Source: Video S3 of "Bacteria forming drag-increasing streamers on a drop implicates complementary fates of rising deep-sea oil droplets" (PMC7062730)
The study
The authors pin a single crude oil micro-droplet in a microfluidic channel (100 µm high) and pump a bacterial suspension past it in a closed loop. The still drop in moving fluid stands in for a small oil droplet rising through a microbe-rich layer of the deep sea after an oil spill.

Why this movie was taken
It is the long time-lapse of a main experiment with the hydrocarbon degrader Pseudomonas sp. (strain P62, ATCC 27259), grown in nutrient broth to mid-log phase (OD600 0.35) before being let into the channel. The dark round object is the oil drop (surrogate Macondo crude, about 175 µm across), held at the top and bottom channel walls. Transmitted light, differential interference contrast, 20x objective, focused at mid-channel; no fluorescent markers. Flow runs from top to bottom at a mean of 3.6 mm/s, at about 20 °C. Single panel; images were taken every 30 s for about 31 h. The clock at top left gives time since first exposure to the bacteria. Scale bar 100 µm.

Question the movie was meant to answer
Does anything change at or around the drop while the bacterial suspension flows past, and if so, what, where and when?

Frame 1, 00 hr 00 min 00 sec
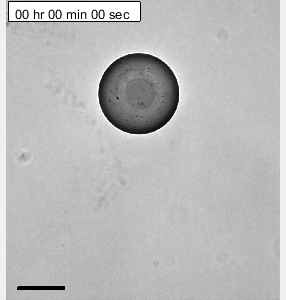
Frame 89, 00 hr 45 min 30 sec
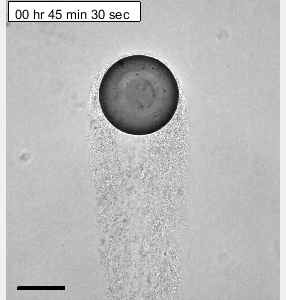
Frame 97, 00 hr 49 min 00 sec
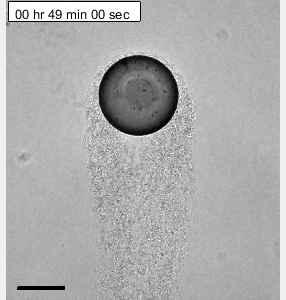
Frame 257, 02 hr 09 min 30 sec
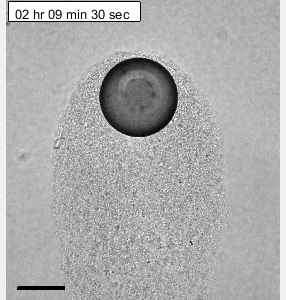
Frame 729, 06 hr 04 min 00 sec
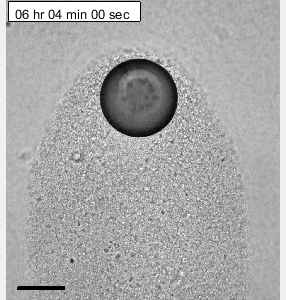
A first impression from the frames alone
The drop seems to lean downstream over a nearly fixed inner patch, most strongly when the visible mat is almost gone. Seen: the inner disc is roughly central at 0 h. By about 14-19 h its dark pattern and bright arc lie well toward the upstream side of the outline, by roughly 20 µm by eye, and later they are more central again. The outline itself moves about 15-18 µm downstream against the wall speck and returns about 10 µm after 19 h 15 min. Inference: the disc may be the contact patch, so the drop body shears over pinned contact lines and acts as a built-in force gauge. The lean peaks near the thinnest mat and relaxes as the new collar grows, so drag on the visible mat cannot explain it. Stronger flow, lower interfacial tension, or an unseen matrix carrying drag would.

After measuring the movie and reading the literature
Oil drop leans most when its mat thins
In one 31-hour recording of one oil drop held between two walls, the drop leaned downstream over its nearly fixed foot, and the lean was greatest, about 12 micrometres, when the visible bacterial mat around it was close to its smallest; why it leaned is not known.

No measurement of flow, interfacial tension or contact line exists for the hours in question, and there is one drop and one run. What follows is a confirmed movement with an untested cause.

A drop squeezed between two walls should touch each in a flat patch narrower than its outline. A central disc of about that width is seen here. The first reader proposed that the drop leans downstream over this foot, most strongly when the bacterial mat is thinnest.

The movement is real. Outline and inner pattern, measured separately, are about 1 µm apart at the start, 6 µm at 2 h, 5-6 µm until 15 h, about 12 µm at 19 h and 5 µm by 26 h. All 12 of 12 frames around the peak exceed every frame from 3 to 15 h. There is no peak across the flow, and three separate pieces of the pattern agree on a gain of 5.5-6.8 µm. When the stage jumps, the inner pattern steps with the wall to within 0.5 px. The upstream rim halves and recovers while edge sharpness shows no matching change. The reader's 20 µm is too large. The foot is only nearly fixed: it drifts by up to 5 µm over hours.

Mat area and lean rise together for two hours, then are unrelated, then move oppositely from 14 to 19 h and from 22 to 26 h. Mat area alone therefore does not set the lean. The stronger claim, a general inverse link, fails: over 14-26 h and 3-31 h the correlation is no better than chance shifts allow (7% and 30%).

The recovery does not wait for the new collar. About 40% of it comes between 19.2 and 20.0 h, just after stage and brightness resets, with mat area still at its minimum. Whether flow or culture changed then is unknown; the passages read mention no intervention.

Three causes remain open: a change in flow or culture, load from mat sliding or hanging out of view, and slip of the foot. Lower tension alone fits poorly, because elongation is 2.6 times larger at 22 h than at 18 h for nearly the same lean, at three edge thresholds. Accelerating debris and known streamer creep suit the load account.

No lean was found in the text, supplement passages or figures inspected; Figures 1E-F and 2 show this drop but skip the peak. A bare drop of the same experiment leans under 1 µm. The paper says its data are in a public archive; flow recordings of this run, if there, would separate flow from softness.

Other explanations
1. Load transfer from sliding or out-of-view mat (about 30%). For: debris accelerates before the peak; Figure 1F shows the tail runs far beyond this view; streamers creep and fail elsewhere. Against: lean stays high with a nearly bare wake. Untested.
2. Interfacial tension alone (about 8%). For: some Pseudomonas make surfactants (general knowledge; this strain untested). Against: at nearly the same lean (8.2 and 8.6 µm) elongation is 1.0-1.1% at 18 h but 2.7-2.9% at 21-22 h, at three edge thresholds, so collar blur does not explain it.
3. Foot slip or shrinking contact (about 12%). For: patch drift above; radius falls 84 to 79 µm. Against: at 19 h the pieces moved 0.6-2.1 µm while lean grew 5.5-6.8.
4. Focus, light or lens effect (about 5%). For: resets at 18:50-19:15. Against: lean grew for four hours before them; no lateral peak; sharpness has no matching peak.
5. Visible mat drag. Fits 0-2.5 h (rho +0.96), contradicted at 14.3-18.8 h (-0.89) and 22-26 h (-0.92). Against a tight inverse law: 3-14 h rho -0.10; 19.25-20.2 h -0.36, not significant; a circular-shift null gives 6.8% for 14.3-26 h and 30% for 3-31 h; increments -0.72, p 0.03, n 9. So 'not set by mat area' stands; 'lean rises because mat falls' does not.

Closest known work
PMC7062730 (opened; source): same drop and mat cycle; drag from flow fields of another drop, no lean. Left as new: the lean time course and its departure from visible mat area, in one drop. PMC4997318 (opened in part): streamers on solid posts creep under steady flow, accelerate and fail; same kind of accelerating creep, no drop, no lean. Listings only, not opened: PMC8000871 (interfacial tension from deformation of free drops in flow), PMC6170446 and PMC4909806 (rhamnolipids disperse biofilms), PMC5954110 (bacteria on printed oil drops). No paper on a wall-pinned drop leaning under a biofilm tail came up; the search covers titles and abstracts only. That a pinned drop leans under flow is established knowledge.

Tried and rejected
Chained wall registration after about 17 h: regions disagree by up to 5 µm because attached cells creep; its outline-inner curve shows the same peak. First speck x-track was biased by the frame border; masked and redone. Streak test of flow speed: uninformative, no positive control. S2 ring fit: residual 2-5 px. S1 disc fit has 2-3 px edge residual. Long-window lean-mat correlation failed the circular-shift null; the short-window one passes, but any two monotone trends would. The two right-hand wall specks match the left one only roughly, with falling correlation.

